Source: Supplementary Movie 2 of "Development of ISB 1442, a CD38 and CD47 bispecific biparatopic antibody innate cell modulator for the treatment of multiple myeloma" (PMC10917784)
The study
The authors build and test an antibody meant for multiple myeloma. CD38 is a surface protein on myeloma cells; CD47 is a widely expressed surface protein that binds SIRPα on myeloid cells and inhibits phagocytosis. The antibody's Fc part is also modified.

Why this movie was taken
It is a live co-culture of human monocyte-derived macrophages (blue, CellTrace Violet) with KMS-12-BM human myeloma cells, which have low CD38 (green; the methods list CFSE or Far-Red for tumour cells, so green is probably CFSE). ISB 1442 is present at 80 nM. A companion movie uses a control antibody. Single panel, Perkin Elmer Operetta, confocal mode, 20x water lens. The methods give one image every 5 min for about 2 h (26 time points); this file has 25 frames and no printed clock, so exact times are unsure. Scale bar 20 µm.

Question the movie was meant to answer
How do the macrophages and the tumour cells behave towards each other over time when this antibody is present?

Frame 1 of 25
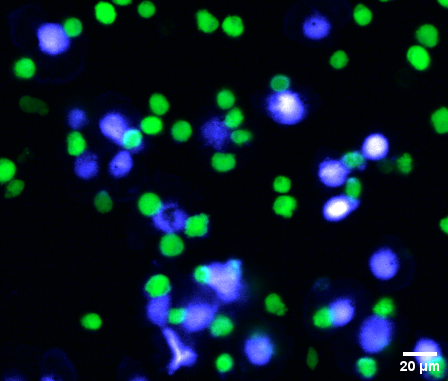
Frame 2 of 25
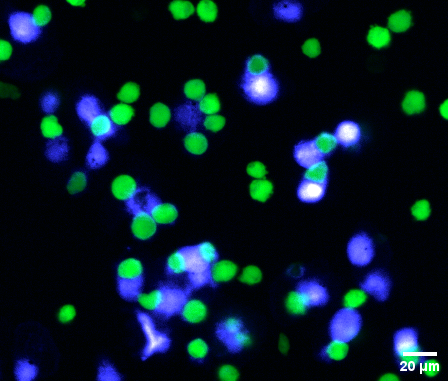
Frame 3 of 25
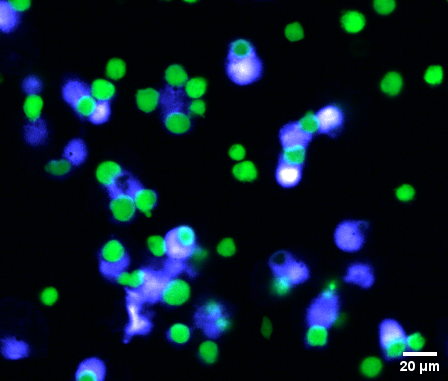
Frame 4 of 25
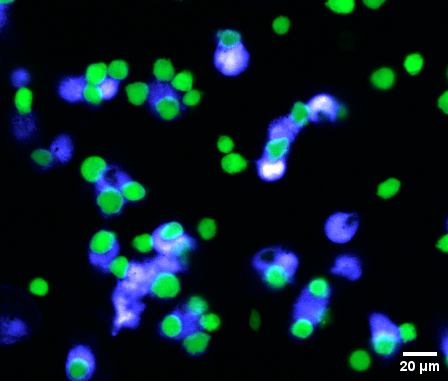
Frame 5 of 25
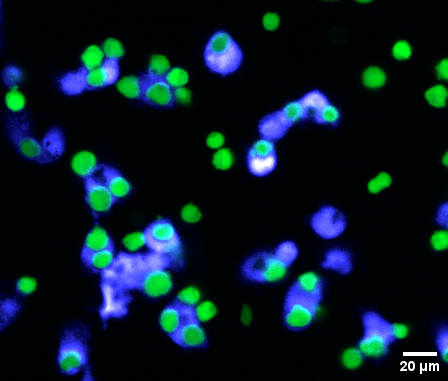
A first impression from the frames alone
One target is held without uptake for most of the movie, then cupped by a different, already full macrophage. This target has a partial CellTrace overlap against one macrophage in frames 1-2 and loses it by frame 3. It stays beside the cluster, then sits on the tip of the ovoid macrophage from about frame 14 to 24 without being rimmed. In frame 25 it is against the left macrophage, which already holds several cargoes, and thin dyed cytoplasm now curves partly around it. Identity is least certain near frame 11, when the cell blurs. If it is one cell, its antigen level and antibody coat are roughly the same for all three macrophages, so the different outcomes point to macrophage state, not low target CD38, as the limit. The ovoid cell may also carry or present targets to better eaters. The notes describe the pieces separately and do not link them as one target's history.

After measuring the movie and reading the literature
A long-held myeloma cell changes macrophage partners
One antibody-exposed myeloma cell (one cell, in one film) touched two or three macrophages in turn without being swallowed, and at the end a macrophage that had already eaten several cells was partly wrapped around it, but no swallow is seen to finish.

The test that would settle this, whether the last cup closes, cannot be run: the film ends first. Neither can receptor staining or counts over many serial contacts. What follows is one target in one film.

A myeloma cell beside the ragged lower-left cluster can be followed by eye through the film. It is sharp in 24 of 25 frames. In frame 11 it is a haze, and both automatic trackers jump to a neighbour there. I take it as one cell at about 90%.

In frames 1 and 2 dye lies all round and over it. By frame 3 it is a plain green cell against the same macrophage and by frames 6-9 it barely touches it. Of seven cells with a full rim at frame 2, six have high rims at frame 12 and this is the only one to lose it. That argues against a simple field-wide focus shift, although thin lamellae do fade then. But the rim measure also gives 1.0 for a cell that is only docked, so an opened cup is about even odds.

The cell then lies on the ragged body and rides on the ovoid lobe that narrows from it, touched only on that side in frames 18-20 (rim 0.21-0.25). The lobe brings it to the loaded left macrophage. Dye from that side meets it from frame 21, and in frames 24-25 about two thirds of its edge is rimmed. Ingested cargoes are rimmed all round in 5 of 5 readings. This one is open at upper right and still bright.

The proposed meaning does not follow. Uptake of this cell was completed by 0 of 2-3 macrophages, so a poor target is not excluded. The upper macrophage, which lost it, enclosed two other cells, so it was no fixed non-eater. The ragged/ovoid body, seen to enclose nothing, remains a candidate poor eater, but it is one body. CD38, antibody coat and macrophage receptors were not measured. Carrying or presenting describes position only.

No clear repeat was seen in 0 of 3 other movies, on sampled frames. Docking without uptake is common with control antibody and occurs in the other ISB 1442 film.

The paper shows a snapshot of this film and population data (Supplementary Figs 3 and 7, Figs 2 and 4), not this history. The nearest known result is cargo passing from Müller glia to microglia in zebrafish; sequential eating is known with daratumumab. What is left is a single unfinished example, best explained by crowded contact.

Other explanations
(1) Macrophage state decides (first reader), about 15% as main cause. Needed tests, receptor staining and serial-contact counts over many targets, cannot be run here. For: the ragged/ovoid body is not seen to enclose any target although several touch it (1 body). Against: the upper macrophage, which let this target go, enclosed 2 others (frames 3-5, rim 1.0, G 223; frame 24, rim 1.0, G 177). 
(2) Poor target (low CD38, little antibody, mechanics), about 15%. For: 0 of 2-3 macrophages completed uptake, and the upper macrophage took a neighbouring target while losing this one; 1 of 7 lost cover. Against: a cup does begin in frames 21-25. CD38 and antibody on this cell were not measured. 
(3) For frames 1-2 only: overlap in depth or docking rather than a cup, about 50%. For: lamellae fade by frame 5 (low-dye area 12.5% to 6.2%), and rim 1.0 also occurs on a merely docked cell. Against: 6 of 7 kept or regained high rims, so a field-wide focus shift alone is insufficient; an arc of dye hooks round the target in frame 2. 
(4) Identity swap at frame 11, about 10%. 
(5) Active carrying or presentation to a better eater, under 5%: position only, no test available.

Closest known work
Nearest: PMC10820749 (opened): zebrafish Müller glia form a cup round a dying cell which microglia then often take; wrestling and lateral passing described. Same: first holder is not the final engager. Differs: apoptotic targets, glia, in vivo, completed transfers. 
PMC4622648 (opened): daratumumab; one macrophage sequentially engulfs five Daudi cells in about 15 min. Same: fed macrophages keep eating CD38-antibody-coated cells. Differs: no history of one target across macrophages. 
PMC13111440 (opened): FcγR hypophagia after a meal of coated cells; bears on, and would not predict, a cup by a loaded macrophage. 
PMC5617392 (opened): anti-CD47 time-lapse engulfment; no partner change in passages read. 
PMC12716991, PMC13117700: search abstracts only. 
Left as new: one incomplete serial-contact history with a live, antibody-exposed tumour cell.

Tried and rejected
Automatic segmentation and a drift-corrected tracker both jumped to cargo in the upper macrophage at frame 11, so their later values there are not used. Automatic distance to the left macrophage caught ovoid or cluster dye and is not used. One negative control fell on background (G 2); free segmented cells serve instead. Whole-field green-dye overlap rises with real ingestion and cannot isolate depth overlap. Target fading as a sign of uptake rejected: total green also falls. Not runnable: frames after 25, z-stacks, receptor or CD38 stains, repeat wells.

